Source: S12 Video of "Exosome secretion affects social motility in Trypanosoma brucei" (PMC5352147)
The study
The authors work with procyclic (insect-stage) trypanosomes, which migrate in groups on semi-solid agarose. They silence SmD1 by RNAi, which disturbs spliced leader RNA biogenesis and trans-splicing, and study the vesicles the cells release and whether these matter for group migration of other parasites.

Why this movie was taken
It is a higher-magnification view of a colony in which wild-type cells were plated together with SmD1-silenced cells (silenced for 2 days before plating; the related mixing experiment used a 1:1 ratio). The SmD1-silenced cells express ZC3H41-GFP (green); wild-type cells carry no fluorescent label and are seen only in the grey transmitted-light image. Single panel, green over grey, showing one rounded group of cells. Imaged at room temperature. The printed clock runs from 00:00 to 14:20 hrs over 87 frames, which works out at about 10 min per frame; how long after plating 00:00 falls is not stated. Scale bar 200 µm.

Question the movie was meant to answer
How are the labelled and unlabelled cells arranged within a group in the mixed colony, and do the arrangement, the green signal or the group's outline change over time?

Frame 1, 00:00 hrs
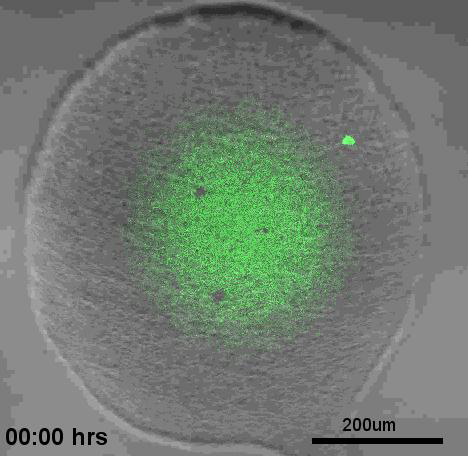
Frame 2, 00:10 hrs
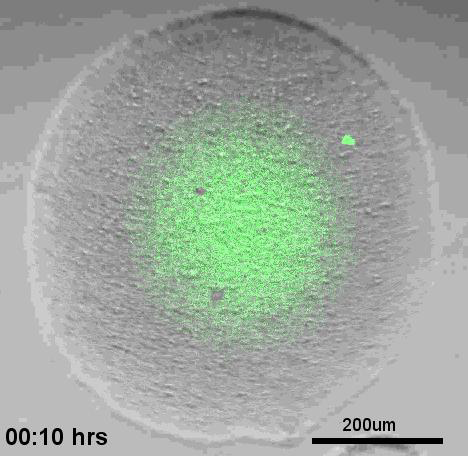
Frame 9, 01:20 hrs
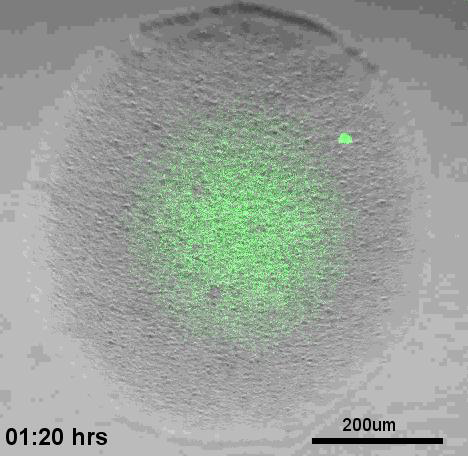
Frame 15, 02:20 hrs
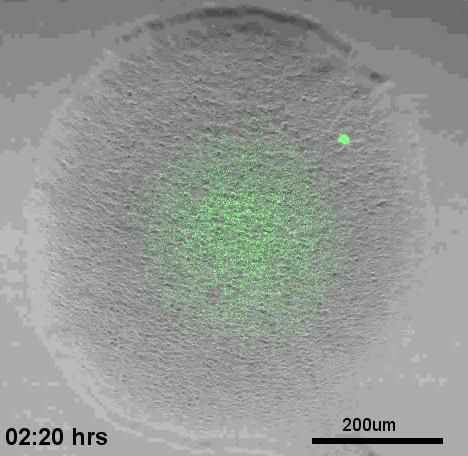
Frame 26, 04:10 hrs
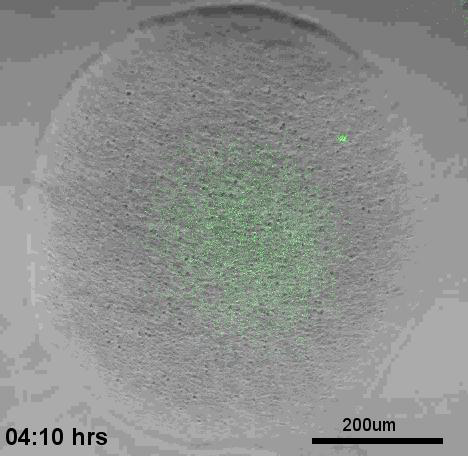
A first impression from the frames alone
A neighbouring group withdraws, returns and fuses with a group that contains silenced cells. Seen: the neighbour's edge is in view at 00:10, smaller at 00:20, gone by 00:40, back at 01:30, and in contact by about 01:50-02:00, after which the lower right border stays open. Inference: a retreat followed by fusion is not simple lasting repulsion. It could be an avoidance response that adapts or is overcome, cell-driven wandering of the neighbour, or passive film movement from wetting and drying. The neighbour shows no GFP, but its composition is unknown and most of it is out of view.

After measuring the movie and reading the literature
A trypanosome ball joins a neighbour after all
In one movie of a colony mixing normal and vesicle-releasing parasites, a neighbouring edge pulls back, returns about an hour later and becomes continuous with the filmed ball (one event, cause untested), although the paper says such balls never merged.

First, what could not be tested. This is one encounter in one movie. No opened movie holds a comparable pair of groups, most of the neighbour is out of view, and cells cannot be followed between frames. Whether exosomes matter here is therefore untested.

Procyclic trypanosomes on agarose travel as fluid-bounded groups. The source paper says that when wild-type cells are mixed with SmD1-silenced, exosome-secreting cells, the mixture forms balls that never merge. The first reader noticed a neighbouring edge that leaves, returns and joins the filmed ball.

That sequence is in the pixels. At 00:10 a dark-rimmed dome lies below the lower-right flank; at 00:20 only its tip remains; from 00:30 to 01:20 it is absent. It is back at 01:30, has advanced about 34 um by 01:40 (by eye; at least 20 um from the profile), and at 01:50 one oblique edge continuous with the ball replaces the dome. An open neck of about 115-120 um is measurable late in the movie. Frame-to-frame shifts are below 1 px, so stage motion does not explain it. By eye, cell-like texture occupies the junction, but the texture measurement did not confirm this: it was already as high before the joining.

The check exposed a fault in the movie. The grey layer of the 00:00 frame correlates 0.28 with the next frame and 0.90 with the last ones. The open neck visible at 00:00 thus belongs to the end, and we do not know whether the groups were connected before 00:10.

The driver is uncertain. In S11, from the same kind of mixture, a ball pinches off and the pointed parent stump retracts and later extends, but does not rejoin. The S12 neighbour may be a parent or sister lobe reconnecting. Its rim shows no green, but rims normally show none. Fluid-film movement could contribute. Fading avoidance is possible because green halves over the same period, but bleaching would do the same.

The sequence is known. Oberholzer and colleagues described procyclic groups linked by a bridge that intermittently broke down and reformed before merging. What remains new is one such joining by a ball containing silenced cells, which the paper does not report and whose figure panels miss the approach.

The observation is confirmed; ordinary merger or reconnection is the likeliest reading. Its worth is one possible counterexample to 'never merged', plus a warning about the first grey frame.

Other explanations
(a) Reconnection after an earlier pinch-off (about 30%, inside the main reading). For: the ball has a pointed lower-right corner in frames 2-11; S11 frames 13-18 show pinch-off with a pointed, retracting stump that re-extends by frame 76. Against: the S11 stump never rejoined its ball; corner and dome do not face each other exactly; no valid grey image before 00:10.
(b) Passive wetting, drying or capillary coalescence as the main driver (about 15%). For: fast joining, smooth neck, and colonies are thin fluid layers. Against: the rest of the outline hardly moves.
(c) Avoidance of exosomes that adapts or fades (about 7%). For: central green falls from 64.7 to 32.5 between frames 2 and 12. Against: bleaching gives the same fall, one event, no control pair, and known mergers include broken contacts.
(d) Stage, focus or splice artefact (about 3%). Against: shifts below 1 px; the misplaced grey layer is frame 1, outside the event.

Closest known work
Nearest: PMC2813273 (Oberholzer 2010; opened): procyclic groups merge through a pseudopod that intermittently breaks and reforms before stable contact; later-stage groups avoid one another. Same: broken contact, return, merger. Left as new: one such joining by a ball containing SmD1-silenced cells.
PMC5352147 (source; opened): says balls in this mixture never merged.
PMC8807625 (opened): repulsion and pH taxis; no merger in passages read.
PMC7987620 (opened): thin fluid layers with cells stopped by the border; supports the film rival; no merger in passages read.
PMC13489481 (opened): model with a hydrodynamic boundary; no such event in passages read.
PMC10482365 (review; opened): retells the repellent claim.
PMC4683075 (opened): nothing closer.
PMC7426175 (abstract only): avoidance between groups, attraction to bacteria.

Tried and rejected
Automatic apex and circle fits were unreliable because scale-bar text overlaps the neighbour. The first scale value in a check joined clock text to the bar; corrected in a check. Gap texture was contaminated by label pixels; the strip under the bar gave no clear rise at joining. The green centroid drifts to lower right (239,224 to 255,240, frames 3-29) as the signal dims; not used as evidence of transfer. Green excess was zero everywhere outside the core, hence uninformative.

